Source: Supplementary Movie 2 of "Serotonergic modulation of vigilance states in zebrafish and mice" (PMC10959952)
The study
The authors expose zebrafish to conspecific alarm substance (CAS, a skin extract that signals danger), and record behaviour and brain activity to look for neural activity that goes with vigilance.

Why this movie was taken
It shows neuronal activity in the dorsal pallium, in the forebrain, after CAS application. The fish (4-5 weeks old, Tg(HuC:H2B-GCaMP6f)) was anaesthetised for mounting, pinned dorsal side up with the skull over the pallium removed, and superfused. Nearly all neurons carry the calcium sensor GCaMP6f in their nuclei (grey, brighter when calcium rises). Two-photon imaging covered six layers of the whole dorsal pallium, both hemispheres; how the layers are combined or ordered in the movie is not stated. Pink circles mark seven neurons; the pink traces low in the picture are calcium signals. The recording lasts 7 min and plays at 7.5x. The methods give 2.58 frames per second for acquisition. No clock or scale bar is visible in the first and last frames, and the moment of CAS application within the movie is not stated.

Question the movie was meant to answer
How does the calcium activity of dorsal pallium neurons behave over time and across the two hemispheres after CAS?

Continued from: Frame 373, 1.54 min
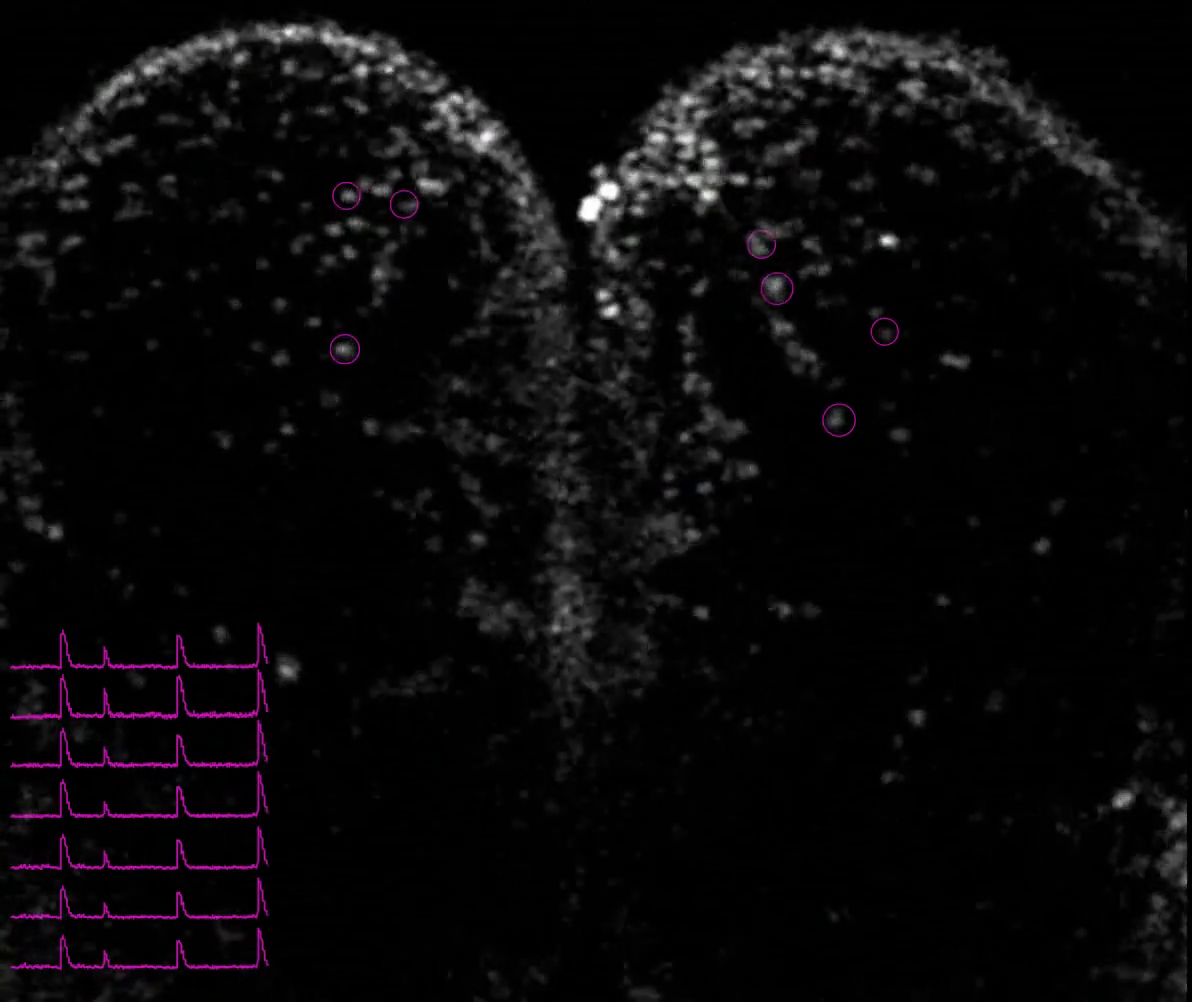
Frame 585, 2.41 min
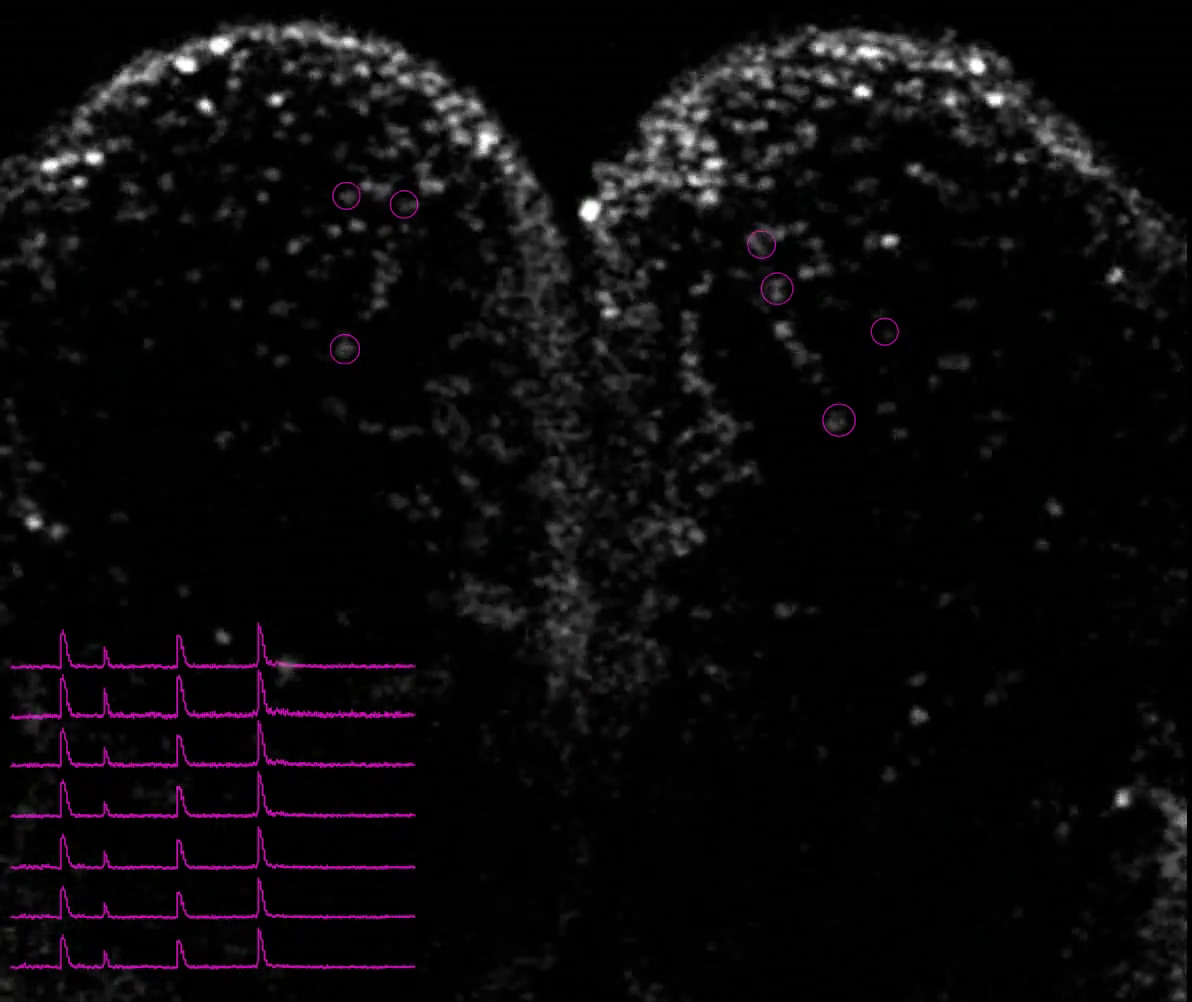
The circled ensemble stays silent for about 55 s after its fourth burst, its longest pause yet, and the silence spans both hemispheres. All seven traces lie flat apart from a slight tail in the upper ones for several seconds after the burst, perhaps residual calcium or weak firing. The bursts are therefore episodic and irregular. The long pause could reflect slow recovery after the largest burst or an absent trigger, but one long gap cannot separate these or tie it to CAS.

Rim neurons do the opposite. Within about 9 s they are bright again on both sides, including the lateral cluster, and the active cells keep changing through the silence. A neuron beneath the four-cell side's rim brightens, then fades over tens of seconds, out of step with its neighbours. The rim thus probably has its own ongoing drive, and its activity alone does not trigger the ensemble.

I earlier called the medial tip cells never-dimming, but one has now faded, so that label fits only its brighter neighbour.

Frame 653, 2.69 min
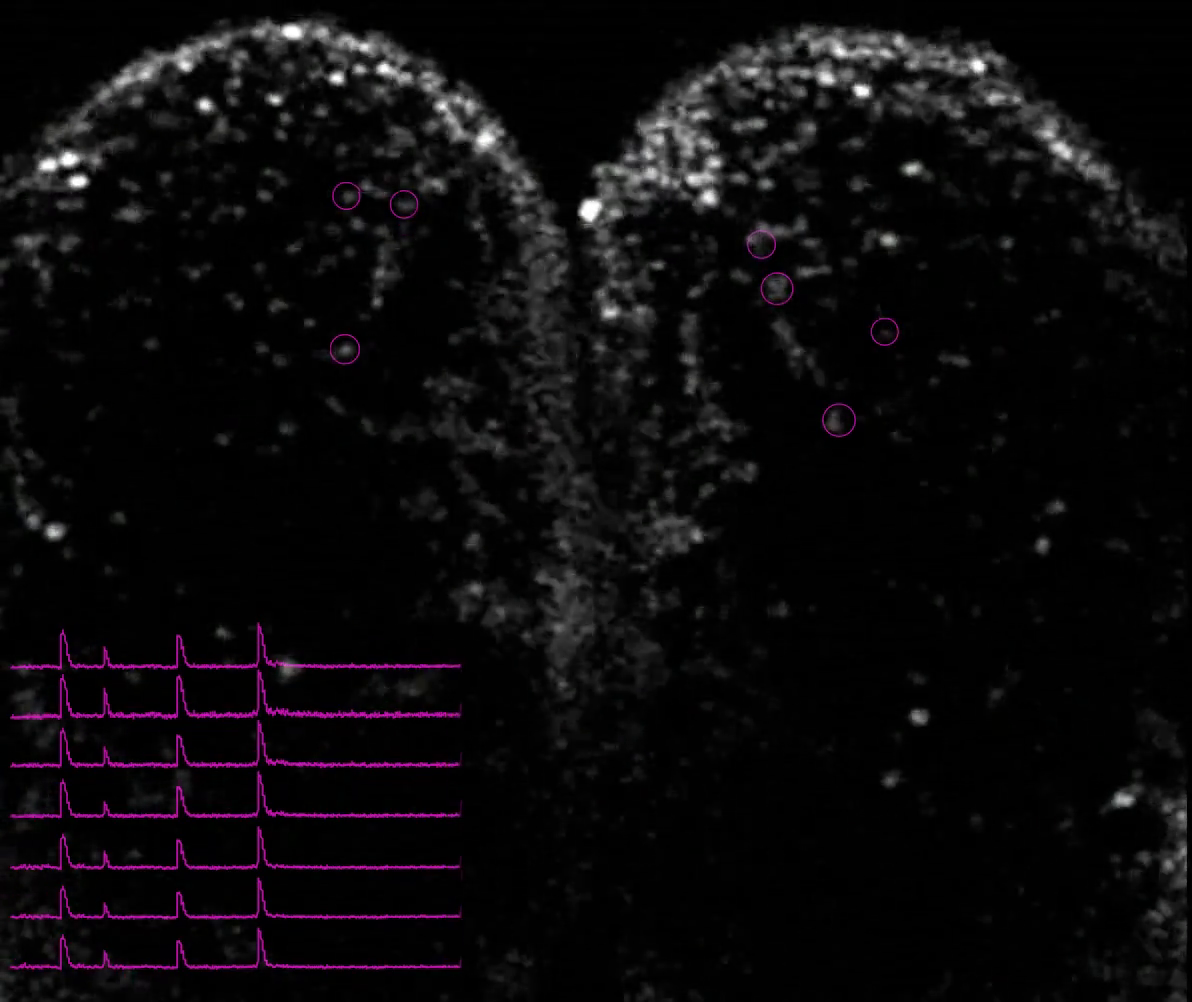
The circled ensemble remains silent in both hemispheres, extending its pause to about 70 s after the fourth burst. The circled cells show no change beyond flicker and the traces stay flat, so there is no sign of a slow build-up.

The rim surges briefly several times during this silence. About 6 to 9 s in, neurons along the four-cell side's rim and one just beneath it brighten strongly, while the three-cell side's lateral cluster is also bright, and most dim within another 3 s. Smaller surges follow, with the cluster relighting near the end. Individual rim cells take part inconsistently, yet the rim as a whole rises and falls together on the two sides, while midline neurons do not follow. The rim thus probably receives a shared bilateral drive that recruits a changing subset of cells each time.

Even these bilateral surges do not recruit the circled cells at once, so a rim surge is not a sufficient trigger.

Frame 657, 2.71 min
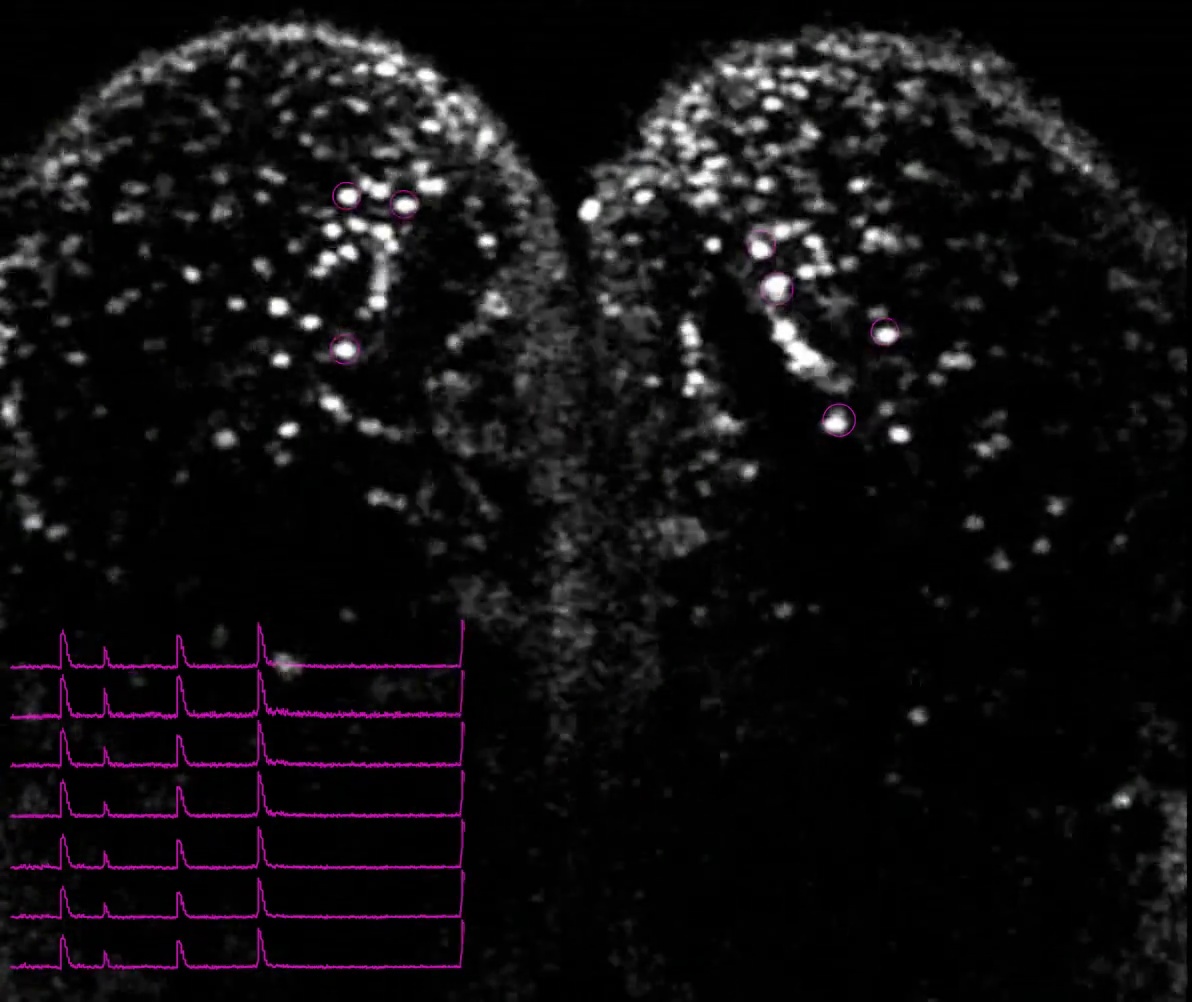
The ensemble fires a fifth burst across both hemispheres after about 70 s of silence, with no build-up beforehand. All seven circled neurons brighten within about half a second, with the uncircled arc, string and midline column, plus many scattered deeper neurons. The traces match or slightly exceed the fourth burst, but the burst spreads much further through the pallium, to roughly twice as many neurons. The long pause was therefore not run-down.

Across the bursts, size roughly follows the preceding gap: smallest after 15 s, larger after 25 s, largest after 30 and 70 s. This would fit a network that recovers from synaptic depression or slow after-inhibition before igniting again, though a trigger of varying strength is not excluded.

Rim neurons on both sides flare at onset, medial ones most strongly, and the lateral ones, including the cluster, dim again about half a second later. The ensemble thus again ignites with a rim surge. Nuclei shift by only a small fraction of their width and midline neurons do not dim, so the rim's rapid fall is probably neural rather than a focus change.

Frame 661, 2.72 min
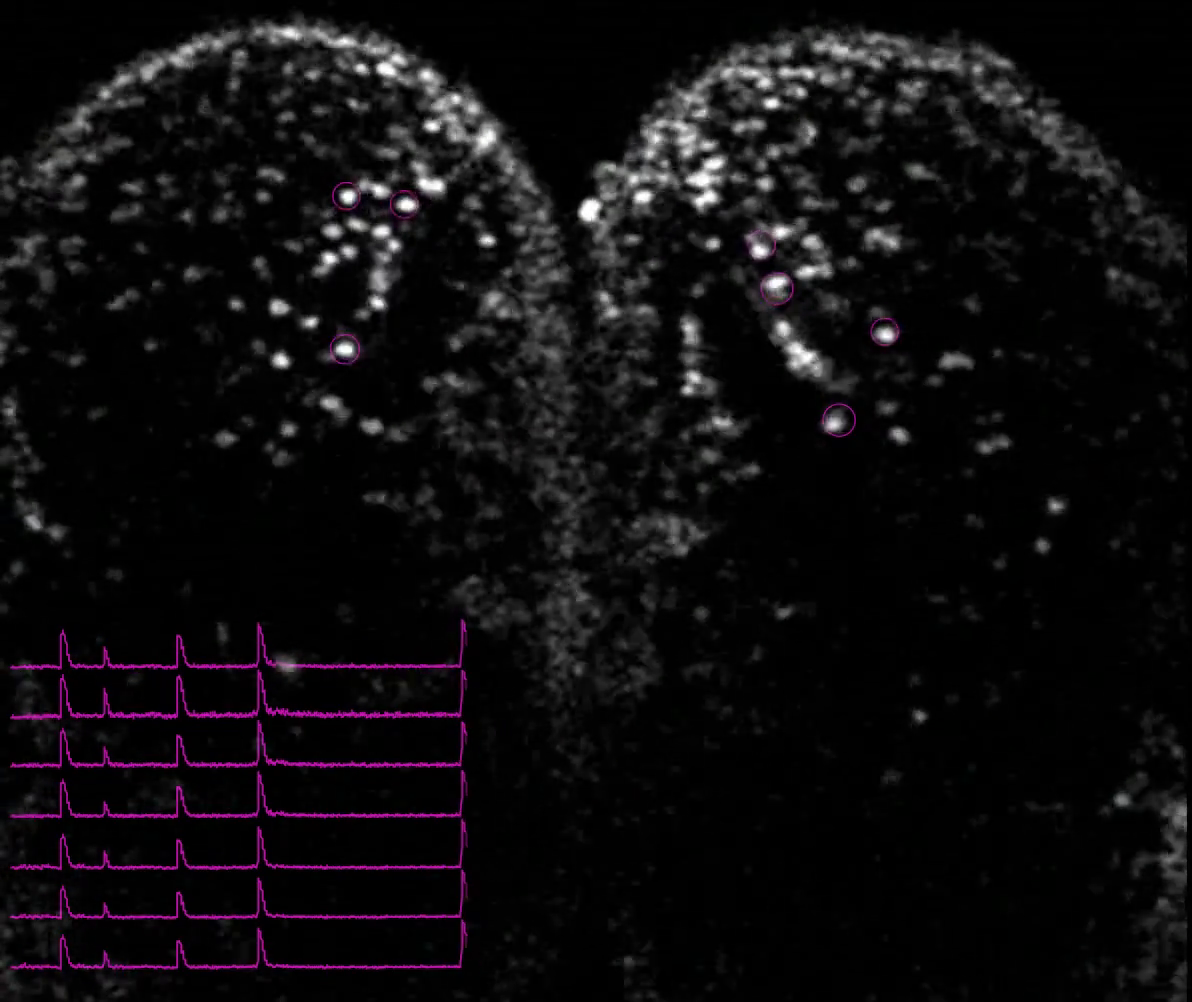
The fifth burst has peaked and is starting to end in both hemispheres, within about a second of the ensemble's explosive ignition. All seven traces turn over together and begin to fall from peaks that match or slightly exceed the fourth burst, so the strong firing was probably brief and shared. The circled neurons are still bright because the sensor in their nuclei reports calcium that takes seconds to clear.

The ensemble does not fade uniformly. The upper circled cells, especially on the three-cell side, stay bright, while the lowest circled cell on the four-cell side, the string and the midline column dim more. Scattered deeper neurons fade most, some nearly to background. The circled cells may thus belong to a strongly driven core, with peripheral neurons recruited more weakly or briefly. The tissue stays in place and the bright medial tip cell holds steady, so the uneven fading probably reflects how much each cell fired.

Lateral rim neurons on both sides have already returned to their usual level or below it while the ensemble is still bright.

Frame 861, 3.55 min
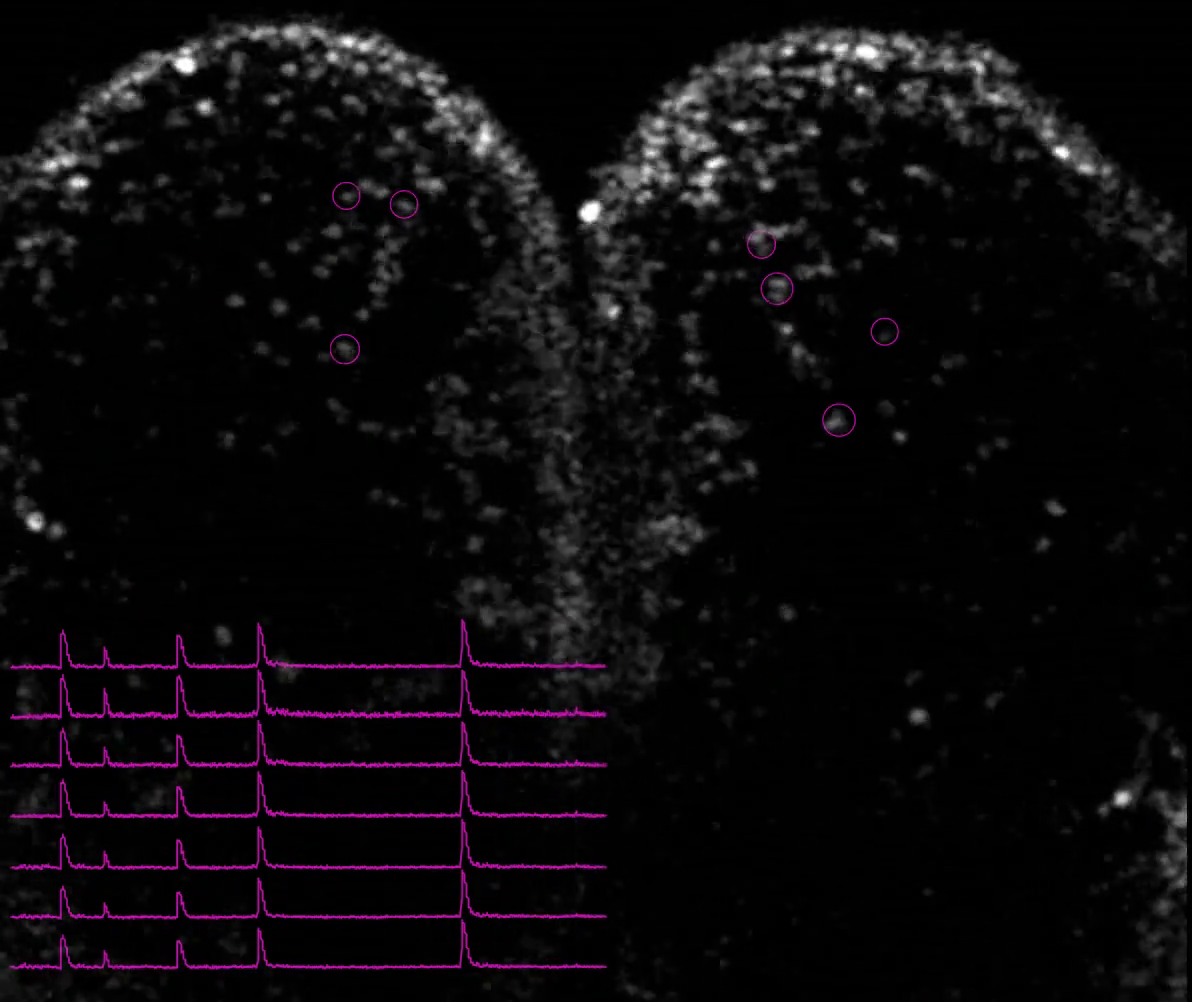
The ensemble shuts off after its fifth burst and stays silent for the rest of this interval, about 50 s since ignition. All seven circled neurons are near baseline within about 8 s, and the arc, string, midline column and scattered deeper cells fade with them in both hemispheres. Apart from a slight tail and a tiny ripple in some traces, nothing follows, so even this largest burst does not start sustained firing.

Recovery from the last burst may limit burst size, but it probably does not set the timing alone: earlier bursts recurred after 15 to 30 s, and that time has now passed without one. A fluctuating trigger or a slowly changing network state would fit better.

Rim neurons stay active meanwhile. The lateral cluster and rim cells on both sides dim and relight in changing combinations, and a deep lateral neuron on the four-cell side brightens and remains bright. The quiet is therefore specific to the ensemble, not a loss of pallial activity.

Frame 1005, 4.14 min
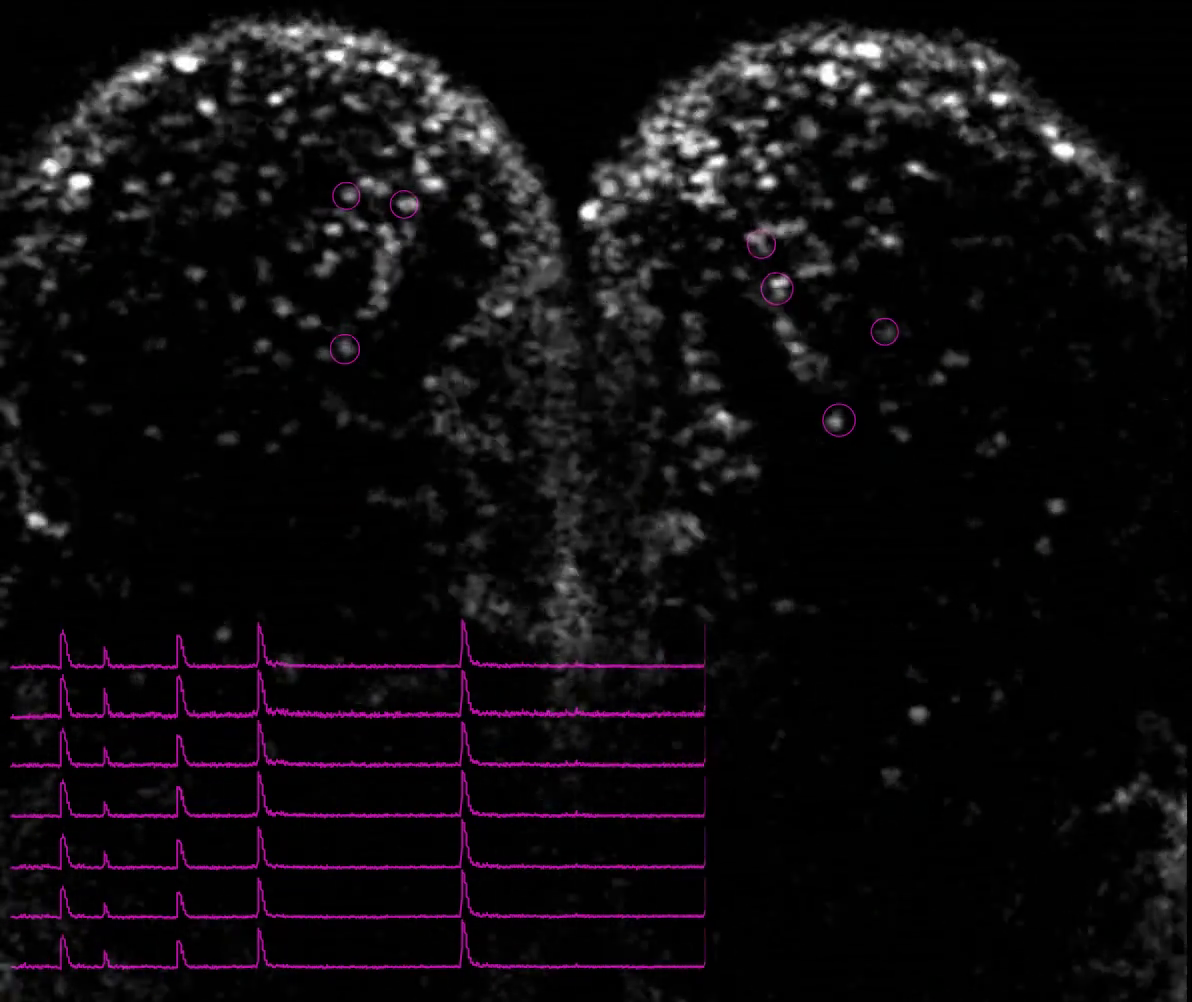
The ensemble is igniting for a sixth time, after about 85 s of silence, its longest pause yet. The traces stay flat until their last point, where a faint, steep upstroke begins on all seven. Circled neurons brighten moderately on both sides, with the arc, string and midline column, so the same wider membership returns. They show no rise until less than a second before this point, so ignition again comes without a slow ramp and passes through a brief partial stage, as at the fourth burst.

Rim neurons on both sides flare at the same moment, after several quiet seconds. This repeats the pattern at the fifth burst and fits a trigger shared by rim and ensemble better than a gradual build-up in the rim.

During the pause, a single neuron medial to the upper circled pair on the four-cell side flashes brightly and is dim within seconds, without igniting the ensemble. Activity in one nearby cell is therefore not sufficient. The upstroke is too incomplete to test whether a longer pause gives a larger burst.

